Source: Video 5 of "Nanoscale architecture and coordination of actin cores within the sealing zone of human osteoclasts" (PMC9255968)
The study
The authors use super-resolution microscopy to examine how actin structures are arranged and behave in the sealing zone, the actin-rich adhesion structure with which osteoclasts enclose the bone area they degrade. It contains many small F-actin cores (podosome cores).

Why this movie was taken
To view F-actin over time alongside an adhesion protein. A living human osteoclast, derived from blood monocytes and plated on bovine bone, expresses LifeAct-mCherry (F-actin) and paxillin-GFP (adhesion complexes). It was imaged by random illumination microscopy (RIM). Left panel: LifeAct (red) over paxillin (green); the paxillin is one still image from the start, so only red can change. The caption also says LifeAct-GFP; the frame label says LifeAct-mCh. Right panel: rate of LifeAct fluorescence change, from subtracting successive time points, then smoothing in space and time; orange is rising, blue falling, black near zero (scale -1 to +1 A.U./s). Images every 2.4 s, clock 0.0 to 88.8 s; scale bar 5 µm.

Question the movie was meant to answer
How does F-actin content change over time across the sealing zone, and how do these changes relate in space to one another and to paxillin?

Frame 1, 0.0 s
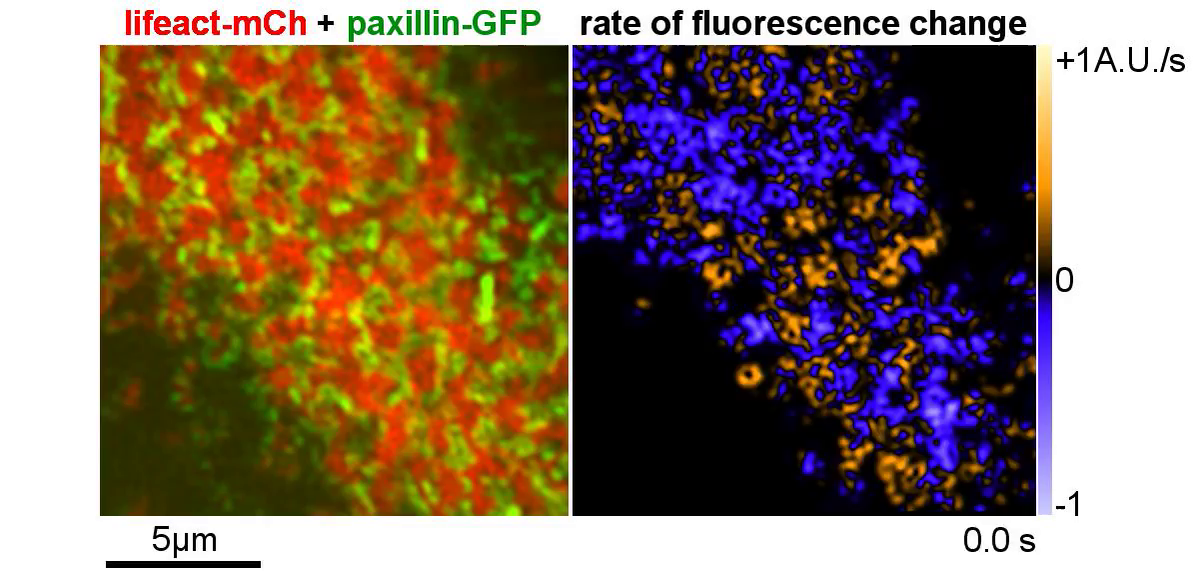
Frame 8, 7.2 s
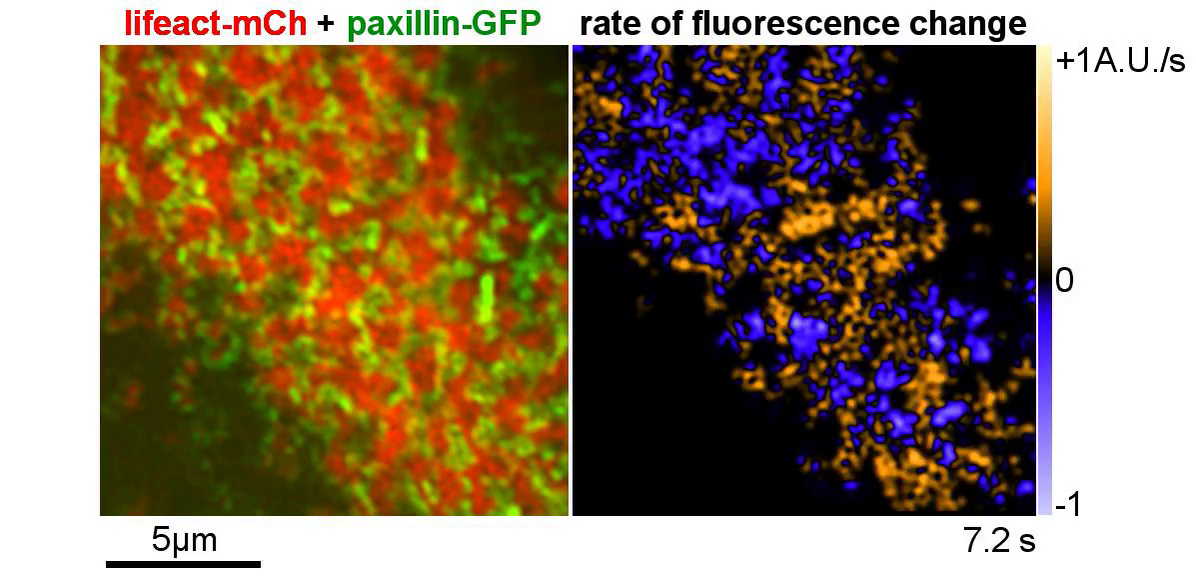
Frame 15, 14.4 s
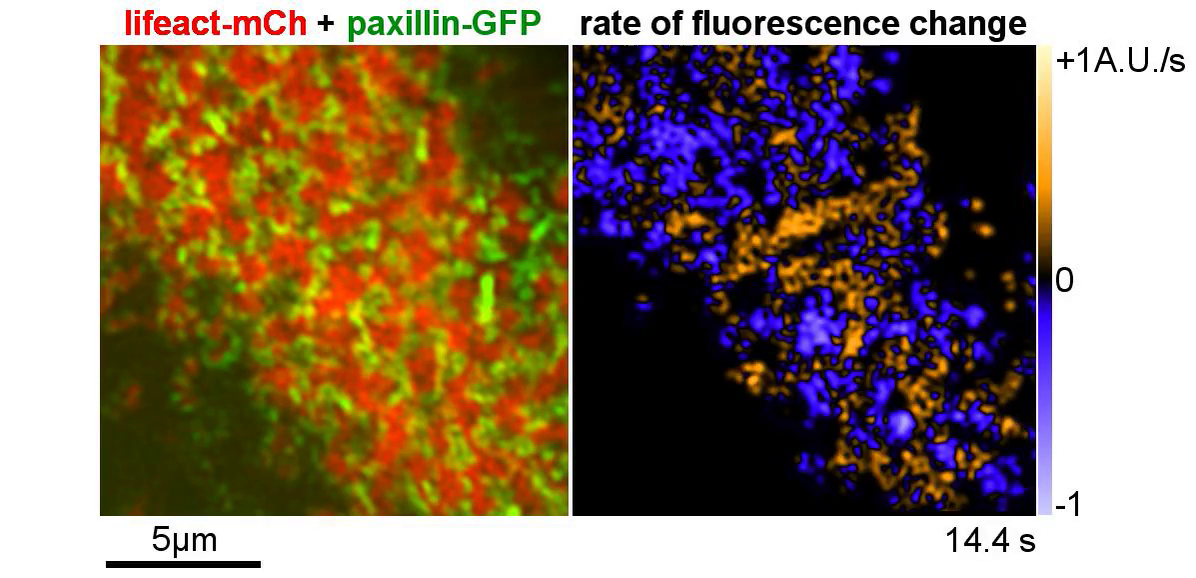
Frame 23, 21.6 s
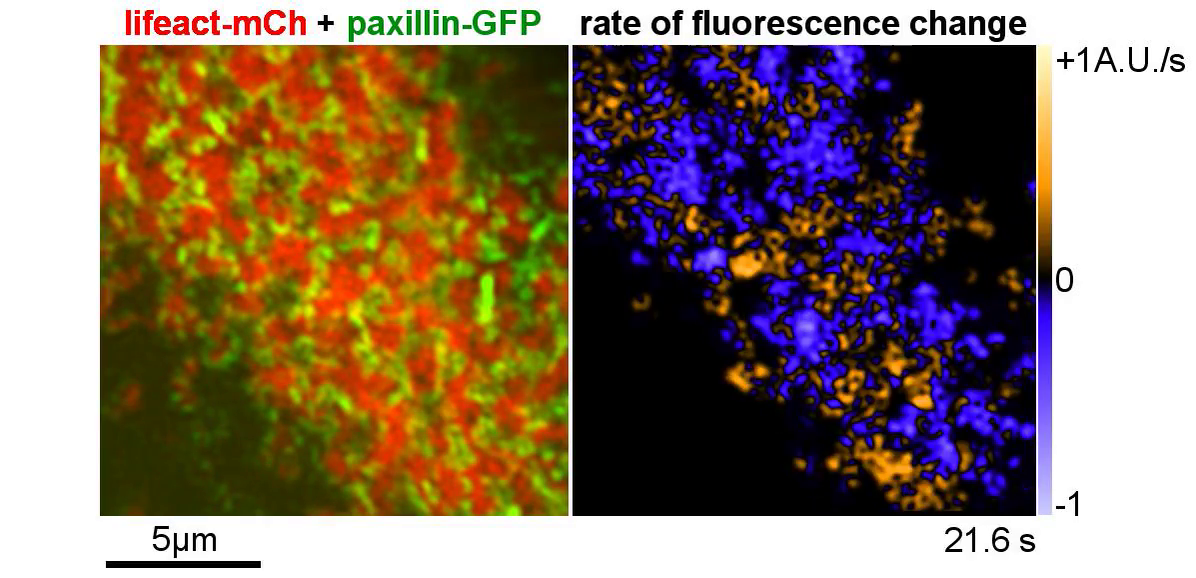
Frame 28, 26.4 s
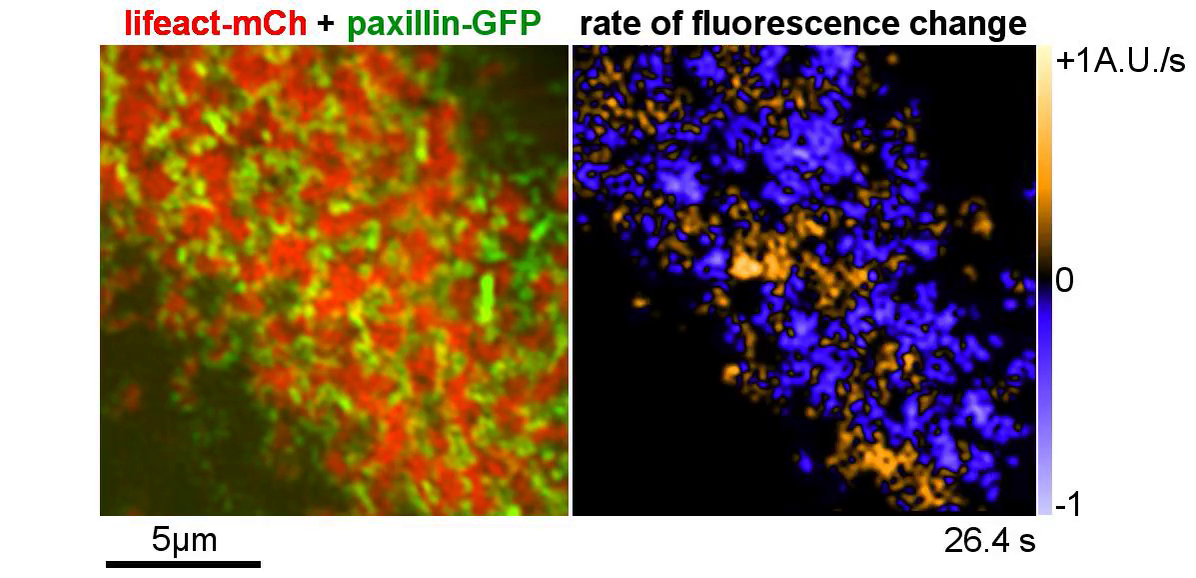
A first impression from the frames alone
An isolated actin spot outside the belt switches between gain and loss on its own. Seen: this small spot, not covered by the notes, gains LifeAct at first and shows a tiny side-by-side gain/loss pair at about 10-17 s. It gains again at about 19-31 s, loses at about 33-41 s, and loses again around 58-62 s. It has no visible contact with belt cores. Inference: if it is a solitary podosome, it is a natural control showing that a core can reverse over tens of seconds without close neighbours. Coupling in the belt would then synchronize existing oscillators rather than create the rhythm. The brief paired signal could be a sub-micrometre shift that crowded belt cores do not show. Because it is small and dim, noise or axial motion is a real alternative.

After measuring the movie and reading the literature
Isolated actin spot is a display effect
A spot that seems to flicker alone outside the osteoclast's sealing belt is a real actin focus joined to the belt by dimmer actin at all 38 time points; it looks isolated because the rate-of-change panel hardly shows change where actin is dim.

Tests that could not be run come first: no unprocessed data, no membrane or volume marker, and under one slow cycle of recording. A rhythm, or its independence, cannot be tested here.

The first reader saw a lone dot in the rate panel, beyond the belt, switching between gain and loss, and proposed a solitary podosome oscillating without neighbours. The dot and its signs are there. Isolation and repeated switching are not.

Aligning the panels places the dot on a real F-actin core in the belt's dim margin. At 38 of 38 time points it is joined to the belt by actin that keeps 52-84% of the core's brightness above background. The same measure finds essentially no bridge for 9 of 12 separate spots in Video 3, so it can detect isolation. Another actin maximum lies 0.69 um away, about the typical spacing of direct neighbours.

The dot looks alone because the panel depends on brightness as well as change. For the same true change, display gain rises from 0.4 at LifeAct 60 to about 129 at 200; near the spot 65% of clearly changing pixels are shown as nearly black, against 3% in the belt. Video 3 has the same property. The Methods state no such weighting; its origin is unknown.

Raw LifeAct shows one rise and one fall: 137, 162, 109 units, with noise near 1. Displayed and raw signs agree at 31 of 34 time points; the three failures are the first apparent loss, which fits a small shift of brightness inside the core (inferred). After 72 s fading continues unseen by the panel.

Two results cut against a simple dismissal. First, dividing by nearby background removes most of the rise, so even the single reversal may be partly regional or focal; subtracting an annulus keeps it. Second, the core is unusually out of step with sites 1-2 um away: median correlation -0.31 over 5 sites, in the lowest 9% of 191. That leaves room for a core that is joined to the belt yet changes locally, but from one spot chosen by eye it is a lead only.

Single-podosome fluctuation and neighbour coordination are already in print, and the source reports both in sealing zones. What remains is a caution: in these two rate videos, black does not mean unchanging actin, and gaps at dim margins are not separations.

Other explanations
1. Solitary autonomous oscillator. Against: bridge at 38 of 38, neighbour at 0.69 um, one reversal at most. For: unusually low correlation with sites 1-2 um away (lowest 9% of 191). As stated, about 4%; the weaker 'joined but locally independent' version is the novel case.
2. Focus or regional background contributing to the slow trend. For: correlation 0.88 with dim area about 2.3 um away; dividing by it removes most of the rise. Against: relative range 0.38 for the spot, 0.22 nearby background, 0.16 far background; annulus flat. Also, that background may contain real actin. About 30% that it contributes materially, mainly to the rise.
3. Noise. Excursion 53 against about 1 unit; <2%.
4. Whole-field drift. 0.0 px at 7 sampled times, though the film may be pre-registered; <3%.
5. Paxillin bleed into the red display. Local red/green spatial correlation 0.47, so some of the bridge's static brightness could be shared signal; but green is a still image and the red around the spot changes. <10% as the main cause of the bridge.
6. Vesicle or actin comet. Persistent core, about 0.15 um displacement; no marker, about 5%.
7. Actin passing to the neighbour 0.69 um away, which rose 110 to 133 and stayed 121-133 as the spot fell; untested, about 20%.

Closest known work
Nearest, source PMC9255968 (text passages, Figs 3 and 5 opened): single-core F-actin fluctuation and local synchrony in the same cells. Left as new: only the unstated intensity gate, a caution about the video and not biology.
PMC5062568 (opened, passages): dendritic-cell podosomes; neighbours share LifeAct fluctuations, distant pairs do not; cites individual oscillations. Differs in cell and arrangement.
PMC10202956 (opened, passages): model of individual oscillators coordinated by actin diffusion, close to the first reader's inference.
PMC5802837 (opened, passages): LifeAct oscillation of single macrophage podosomes, read as z movement.
PMC1779809 (opened, passages): isolated podosomes versus interconnected sealing zone in fixed osteoclasts.
PMC5979552 (opened, passages): review; nothing on this point in passages seen.

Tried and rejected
Noise and drift. Pure whole-field change, although nearby background does remove most of the rise. Duplicate frames removed. Upright LifeAct spots further out rejected as the same object: they do not register with the rate spot. Video 3 spots as true solitary controls: separate in LifeAct but too few, too slow and correlated with the field. Bridge measure checked against separate spots; 2 of 12 in Video 3 gave 0.35 and 0.47, close to this spot's minimum of 0.52, so the measure is graded, not absolute.

